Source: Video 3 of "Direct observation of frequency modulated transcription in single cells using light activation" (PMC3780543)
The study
The authors follow RNA synthesis from a single steroid-responsive reporter gene in living and fixed human U2-OS cells, to learn how steroid level relates to transcription in individual cells. The cells carry a chimeric ecdysone receptor and a reporter gene integrated into the genome by lentivirus, which is switched on by the steroid ponasterone A (PA).

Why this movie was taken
It is one of several live recordings of the integrated gene at 50 μM PA, here with multiple cells in view. The reporter RNA contains 24 MS2 stem loops, bound by MS2 coat protein fused to YFP. This protein is made constitutively and carries a nuclear localization signal, so nuclei glow throughout; a site of active transcription appears as a bright nuclear spot, and single mRNAs can appear as small cytoplasmic spots. Single greyscale panel; each frame is a maximum projection of 18 z-steps 0.5 μm apart, at 37°C. One frame every 15 min, printed clock 0 to 870 min. According to the text, steady-state filming began about 24 h after PA addition, so 0 min is probably not the moment of addition. Scale bar 4 μm.

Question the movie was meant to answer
When is the reporter gene active in each cell over time, and how does its activity compare between cells in the same field?

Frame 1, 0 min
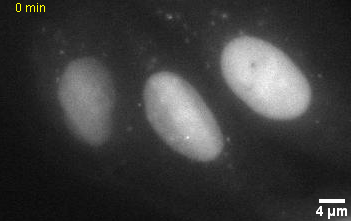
Each of these three U2-OS cells carries a reporter gene that the ecdysone receptor switches on when it binds ponasterone A. RNA polymerases on an active gene make transcripts whose 24 MS2 loops collect coat protein-YFP. Several nascent RNAs held at one locus therefore show as a single nuclear spot, and the spot fades once the transcripts are released and no new ones start. The free coat protein is pulled into the nucleus, which is why whole nuclei glow; that glow reports how much coat protein a cell makes, not how active the gene is.

The steroid is probably already at steady state, so the experiment asks whether a constant 50 μM dose keeps the gene on or lets it switch on and off, independently in each cell.

At this moment only the middle cell is clearly transcribing, with one compact spot near the edge of its nucleus. Its two neighbours, in the same medium, show no clear site, so the shared steroid does not force the genes into step. A weak site could be hidden in the brightest nucleus. Faint cytoplasmic spots around the nuclei, including near the two without a site, are probably exported mRNAs from earlier activity, though some may be autofluorescent granules and the cell borders are not visible.

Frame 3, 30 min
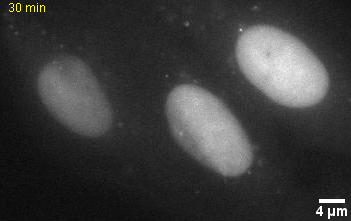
The middle cell's gene appears to have stopped transcribing, or dropped to a level too low to see. Its bright site is already missing at 15 min. That time point alone is weak evidence, because the cytoplasmic spots blur too, but by 30 min they are sharp again and the site has not returned. Its polymerases have probably finished and released their RNAs without enough new initiations to replace them, even though the steroid should still be present. This is a first hint of intermittent activity.

A fainter spot now lies near another edge of that nucleus. It sits almost 6 µm from the place the first site should occupy, and the nucleus has turned only a few degrees, so it is unlikely to be the same locus. It is probably an RNA or a cytoplasmic particle projected over the nucleus.

Neither neighbour shows a convincing active site. The bright spot beside the most strongly glowing nucleus lies at or just outside its edge, so it is more likely cytoplasmic RNA or a granule than a gene switching on. The nuclei keep their relative coat-protein levels while the cells shift apart.

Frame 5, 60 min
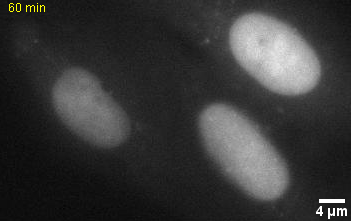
None of the three cells has a visible transcription site at 60 min. The middle cell's gene therefore appears to have stayed silent, or below detection, since its bright site vanished, despite the steroid presumably still being present. The fainter spot over its nucleus is already gone at 45 min, which fits a passing RNA or particle better than a sustained active site. A short, weak burst between 15-min samples could be missed.

The spot beside the brightest nucleus sits further outside its edge at 45 min, supporting the view that it is cytoplasmic and not a gene turning on.

Cytoplasmic spots have become sparse around all three cells. Decay of mRNA made earlier could contribute, but the image is also softer, so lost focus could hide single RNAs and dim sites alike.

The middle nucleus has moved several micrometres relative to its neighbours, probably as its cell crawls, and each nucleus keeps its own coat-protein level.

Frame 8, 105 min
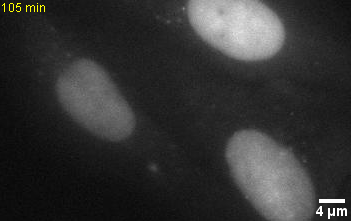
The reporter gene stays silent, or below detection, in all three cells. The middle cell has now gone about 90 min without a bright site, so its gene probably sits in a long inactive state despite the steroid. At 75 min its nucleus carries several faint specks instead of one dominant site. These could be single RNAs inside or over the nucleus, but they are too weak to call a burst.

Cytoplasmic spots are visible again from 75 min although no gene has visibly fired, so the sparse spots at 60 min were probably due mostly to lost focus, not mRNA decay. A patch beyond one end of the dimmest nucleus changes from streak-like at 90 min to rounder at 105 min. It lies outside the nucleus, so it is probably a moving cytoplasmic particle or cluster.

The brightest and middle nuclei move apart, and the middle one broadens, probably through flattening or turning. By 105 min both are partly out of view, so a site in the hidden ends would be missed.

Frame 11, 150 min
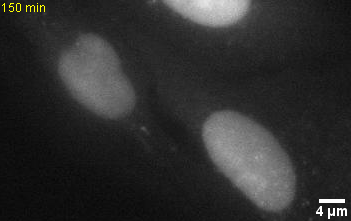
The middle cell's gene has probably fired again, briefly. At 120 min its nucleus carries a compact spot as bright as the one at 0 min. Allowing for the nucleus's movement and change of shape, the two lie within about 0.3 µm of each other. A locus held in place by its surrounding chromatin should reappear like this, whereas a stray RNA would rarely land on the same point. The spot is gone by 135 min, so this burst was caught in one sample only, after about 90 min without a bright site.

A second, weaker speck lies about 3 µm away at 120 min, and a small, dim group lies elsewhere over the nucleus at 150 min. These are probably single RNAs, in the nucleus or in cytoplasm above or below it. By 150 min this nucleus is almost wholly back in view, so a bright site is not simply hiding outside the field.

The dimmest nucleus has no convincing site. The patch beyond its end blurs, then reappears closer to the nucleus as an elongated spot, which supports a mobile cytoplasmic cluster. The nucleus itself becomes more indented, probably deformed as its cell moves.

The brightest nucleus is now mostly out of view, so its gene can no longer be judged.

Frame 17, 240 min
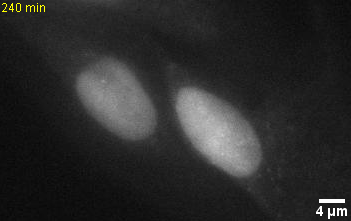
The middle cell's gene may now be firing weakly from a second position. A spot recurs at 165, 180, 210 and 225 min at the same place in its nucleus, to within about half a micrometre, and is unclear at 195 and 240. Scattered RNAs would not keep returning to one point, so this behaves like a locus with few nascent transcripts. In a companion recording of this reporter, a gene that is on almost throughout also drops out in single samples. The place lies about 2.7 µm from the site at 0 and 120 min, where only a faint spot shows at 180. Two copies of the gene, or one locus shifted as the nucleus reshaped, could each explain this.

In the dimmest nucleus the single spot is more likely the cytoplasmic particle passing over or under it. The particle reaches the nuclear edge at 165 min; the spot is about 4 µm further in at 180, some 5 µm further along at 195 and about 2.5 µm beyond that at 210. It then stays within about 2 µm to 240. Such a run along the nucleus is too long for a locus, though a separate brief firing in one of these samples cannot be excluded.

The middle nucleus narrows and glows more, probably because it thickens. The third nucleus has left view.

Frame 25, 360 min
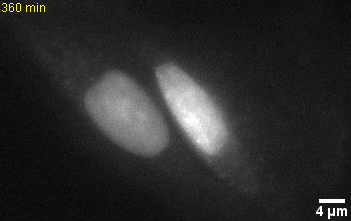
The middle cell's gene still shows weak, intermittent activity. At 255 min a faint spot lies within about half a micrometre of the 0 min site, and at 300 min one returns to the 165–225 min position. At 330 min two compact spots appear, one about 4 µm from an end of the nucleus and one near its middle; neither is visible at 345. At 360 min a brighter compact spot appears about 3 µm from the same end, close to the edge. It could be the gene firing, perhaps from the same place as one 330 min spot, but the nucleus is reshaping too much to match positions closely, and RNA or a particle above or below the nucleus cannot be excluded. The leading speck at 315 min sits elsewhere and fits a single RNA or noise.

In the dimmest nucleus, the spot fades from 255 min and has no convincing successor by 315–360 min, so the cytoplasmic particle has probably left focus or dispersed, unless a weak burst ended.

Between 315 and 345 min the middle nucleus narrows abruptly and glows more, while its neighbour barely changes. It probably tipped on edge or thickened as its cell contracted, stacking more coat protein along the light path. That is not evidence of transcription, and the glow could mask a weak site.

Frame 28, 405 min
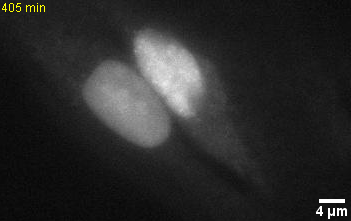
The middle cell's gene does not sustain the possible burst seen at 360 min. The compact spot near one end of its nucleus is already gone at 375 min and does not return there by 405 min. Either a weak burst ended within one sampling interval, or the spot was a passing RNA or particle; with only one time point, these cannot be separated. At 405 min a few faint specks lie over this nucleus, including one at its edge, but none dominates as an active locus should. The dimmest nucleus also shows no convincing site, only a broad, diffuse central glow.

The middle nucleus moves about 6 µm along its neighbour and closes the gap between them. It broadens from 390 min, reversing its earlier narrowing, and by 405 min one end is notched. It is probably turning or flattening as its cell moves. Its new mottling probably reflects uneven coat-protein distribution, perhaps around chromatin or nucleoli, made visible by the thinner profile or sharper focus, not many active genes.

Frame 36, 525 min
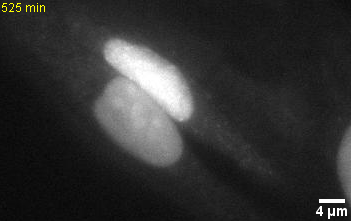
The reporter gene shows no sustained burst in either cell, so both loci stay mostly silent for hours although the steroid is presumably still present. In the dimmest nucleus one faint but compact speck stands out at 435 min and is absent at 420 and 450. It could be a brief, weak burst or a single RNA; one sample cannot decide. Over the middle nucleus, small specks at 420 min and one near its far end at 480 min do not persist in one place, so they fit single RNAs or noise better than a locus firing. By 525 min this nucleus glows so strongly that a weak site could be masked.

That nucleus slides about 5 µm along its neighbour and narrows by 465–480 min, broadens at 510, then narrows again. Its glow tends to rise as it narrows, supporting turning or thickening rather than new coat protein alone.

The dimmest nucleus develops several soft, rounded patches, clearest at 525 min. They are too broad for a single locus and probably reflect uneven coat protein around nucleoli or chromatin.

Fine specks in the tapering cytoplasm, probably the middle cell's, may be exported mRNAs. Another nucleus enters view from 510 min, too little of it to judge its gene.

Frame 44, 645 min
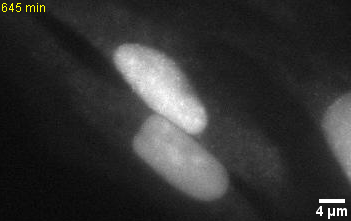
The reporter gene still shows no convincing burst in either of the two cells, so a constant steroid supply apparently leaves both loci silent, or below detection, for many hours. The middle nucleus glows so strongly at 570–600 min that it could hide a weak site. By 630–645 min it is broader and dimmer, and its mottling still contains no dominant spot. This reversal supports flattening or turning as the cause of the glow changes, not gene activity.

The dimmest nucleus slides about 6 µm along its neighbour and becomes narrower. Its soft patches shift and fade but stay too broad for one locus, consistent with uneven coat protein around nucleoli or chromatin.

Cytoplasmic specks come and go with little visible source, so they may be long-lived mRNAs or granules. The tapering cytoplasm, probably the middle cell's, broadens into a blunt lobe by 645 min while its tip stays at least as far out as at 525, so the cell is probably spreading there, not pulling back. More of the newly arrived nucleus is visible, and that part shows only faint specks, no dominant site.

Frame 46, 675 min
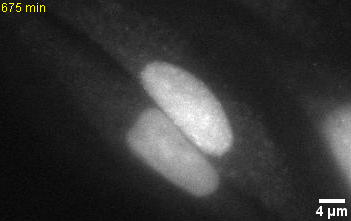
The reporter gene stays silent, or below detection, in both cells. The middle nucleus shows fine specks at 660 min, including one at its edge near the leading end, but none holds its place to 675 min as an active locus should. Its remaining mottling is broad and probably reflects uneven coat protein. The dimmest nucleus also lacks a site, although by 675 min it and the partly visible third nucleus look softer, so lost focus could hide a weak burst there.

The middle nucleus moves about 5 µm, mostly after 660 min, while its neighbour shifts about 1.5 µm roughly the other way, so they slide past each other and share a longer border. The middle nucleus also loses its slight indentation and becomes a smooth oval, perhaps as mechanical load on it changes.

It travels toward the cytoplasmic lobe, which reaches further by 675 min, though its edge is faint. The cell is probably crawling that way, carrying its nucleus along.

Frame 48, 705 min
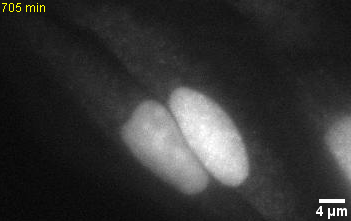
Neither cell shows a convincing burst, so both genes remain silent or below detection despite the steroid. The middle nucleus glows brightly and evenly enough to mask a weak site. In the dimmest nucleus, soft patches stand out more at 690–705 min. They are too broad for one locus and fit uneven coat protein around nucleoli or chromatin. A few faint specks behind the middle nucleus at 705 min may be old exported mRNAs or granules.

The middle nucleus keeps moving toward the cytoplasmic lobe, about 5 µm in all and mostly before 690 min, which supports the idea that the cell carries it along as it crawls. It also swings by roughly 10°, opening a small notch between the two nuclei at its trailing end. Its neighbour drifts over 1 µm the opposite way, and its facing side bows inward along the middle nucleus, probably because crowding through the intervening cytoplasm deforms it.

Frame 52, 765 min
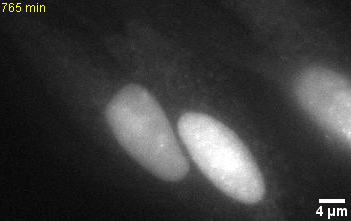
The dimmest nucleus has now switched its reporter gene on: a compact spot absent at 705 min appears by 720 and persists through 765 min. It keeps nearly the same place within the nucleus while the nucleus travels over 2 µm, so a locus holding several nascent RNAs fits much better than a passing cytoplasmic particle. The faint speck at 435 min lay within about 0.5 µm of this place and the spot at 180 min about 1 µm away, so the gene may have flickered then, but it had shown nothing sustained for many hours. Its long silence was therefore reversible, and the cell probably still responds to the steroid. The spot looks weaker and softer at 765 min, perhaps because initiation is slowing, though focus could contribute.

The middle nucleus shows only shifting specks, and its glow could mask a weak site. Its neighbour's burst again suggests that genes fire independently. The third nucleus enters further, with bright specks near its visible edge at 765 min, too incomplete to judge.

The first two nuclei slide past each other, opening a gap at the middle nucleus's trailing end.

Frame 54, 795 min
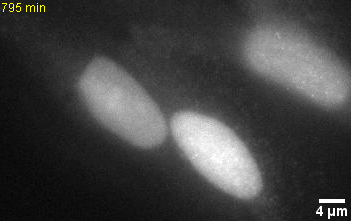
The dimmest nucleus's gene has paused or switched off, or has dropped below detection. Its spot is compact at 780 min, keeping its place as the nucleus moves, then is missing at 795 min. Fine specks elsewhere are sharp at 795, so lost focus alone is a poor explanation. Polymerases probably released their RNAs without enough new initiation, after about an hour of visible activity (720–780 min) with steroid presumably unchanged. One missing sample cannot separate a pause from the end of a burst: in a companion recording of this reporter, a gene that is on almost throughout also drops out for single samples. The spot's recovery at 780 suggests the softness at 765 was mostly focus, not slowing initiation.

The third nucleus, now almost fully in view, carries many small specks but no dominant site. They are probably single RNAs in the nucleus or in cytoplasm above or below it, perhaps from activity before it entered view. The middle nucleus shows only small specks, including a few near its edge.

The dimmest nucleus travels about 6 µm and the third roughly 9 µm in similar directions, probably with their crawling cells, while the middle one barely moves.

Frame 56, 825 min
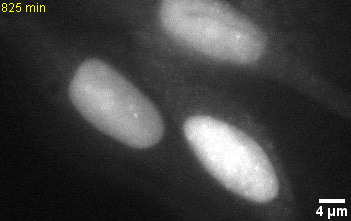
Two of the three genes now appear to be transcribing. In the dimmest nucleus a faint spot at 810 min becomes compact and brighter by 825, keeping its place as the nucleus shifts, as expected when new initiation loads more nascent RNA onto one locus. It returns within about 0.6 µm of its 720–780 position, so the gap at 795 min was a brief pause or a missed detection, perhaps within a longer active period.

In the third nucleus, an elongated bright patch at 810 is followed by one dominant spot at 825 in about the same position relative to the nuclear end. That is probably an active locus, though RNA lying over the nucleus is possible. Its scattered specks fade meanwhile, perhaps partly through focus.

The middle nucleus carries one bright speck at 825, too brief to call a burst and against a strong glow.

The third nucleus travels about 14 µm, trailing a faint cytoplasmic tail, so its cell is probably crawling. The other two nuclei separate.

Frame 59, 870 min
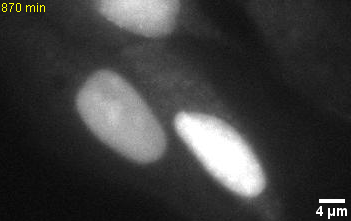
The dimmest nucleus's gene appears to have switched off again. Its compact spot at 825 min is missing by 840 and does not return by 870. At 855 a sharp spot shows in the third nucleus, so lost focus alone is unlikely to explain this. The locus was therefore active intermittently from 720 to 825 min, with one gap at 795, before its polymerases probably released their RNAs without enough new initiation.

The third nucleus has no clear dominant spot at 840, but one reappears at 855, within about 2 µm of its 825 position. This fits a single locus pausing or fluctuating, but the match is loose because the nucleus is turning and partly cut off. By 870 that region is at or beyond the field edge.

The middle nucleus notches at 840–855, then narrows and glows strongly, probably by thickening or turning; its 825 speck does not persist, but the glow could mask a site.

Overall, under presumably constant steroid, these genes fire in separate, mostly unsynchronised episodes. The dimmest cell's gene is silent for hours before its main episode, while the middle cell's shows short, weaker activity mainly in the first six hours.

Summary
Ponasterone A lets the ecdysone receptor activate each cell's reporter gene. Nascent transcripts collect MS2 coat protein-YFP, so an active locus shows as one nuclear spot until its RNAs are released. The general nuclear glow reports coat protein, not transcription.

The middle cell's gene fires at 0 min and, probably, again at 120 min: equally bright spots fall within about 0.3 µm of each other in the nucleus, each seen once. A weaker spot then recurs at a second place, about 2.7 µm away, at 165, 180, 210, 225 and 300 min. Spots at 330 and 360 min may be further activity; after that its glow often could hide a site. The brightest cell shows no convincing site before it leaves view. In the dimmest nucleus, the spot at 165–285 min mostly behaves like a cytoplasmic particle passing over it. Its gene then fires at 720–780 min, is missed at 795, returns at 810–825, and is undetected from 840 to 870. A later arrival probably transcribes at 810–825 min and perhaps at 855. Meanwhile cells crawl, and two nuclei slide along each other and then separate.

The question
The movie answers this partly. The dimmest cell gives the best evidence: no site at 705 min, a compact spot that moves with its nucleus from 720 to 780 and again at 810–825, then none through 870. Earlier flickers at the same place, at 435 and perhaps 180 min, are possible. The middle cell's evidence is recurrence at fixed places in the nucleus, mainly in the first five hours, although each appearance is short. The late arrival's site is probable. Activity is therefore intermittent under presumably constant steroid, and neighbours in the same field are active at largely different times. Two genes were probably active together at 810–825, so episodes can overlap. Four incompletely tracked cells, 15-min sampling, focus changes and strong glow prevent reliable burst frequencies, durations or a test of independence.

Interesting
1. The middle nucleus shows spots returning to two places about 2.7 µm apart. The recurrence is fairly clear; the cause is not. Two copies of the gene, or one locus shifted as the nucleus reshaped, would both fit. A second-colour locus tag, imaged every minute or so, would count the copies. It would also show whether the dimmest cell's gap at 795 min is a pause within one active period.

2. The middle nucleus repeatedly brightens as it narrows (345, 525, 870 min) and dims as it broadens (630–645), so turning or thickening is likely. The dimmest nucleus is different: its outline grows by roughly 30% and its total coat-protein signal about doubles over the movie, so that cell is probably growing and accumulating the protein. Confidence is fair for the narrowing effect and moderate for growth. Measuring volume and total coat protein in 3D, with a chromatin label and a cell-cycle marker, would separate shape from content.

3. Two nuclei slide closely along each other from about 405 min, one bowing inward by 705, before separating. Crowded cells may deform each other's nuclei; other authors propose that moving cell boundaries shape the soft nucleus through the cytoskeleton (PMC8730821). The sliding is clear, the force transfer speculative. Membrane and lamin labels, with sparse cultures for comparison, would test it, and MS2 imaging could show whether deformation affects firing.

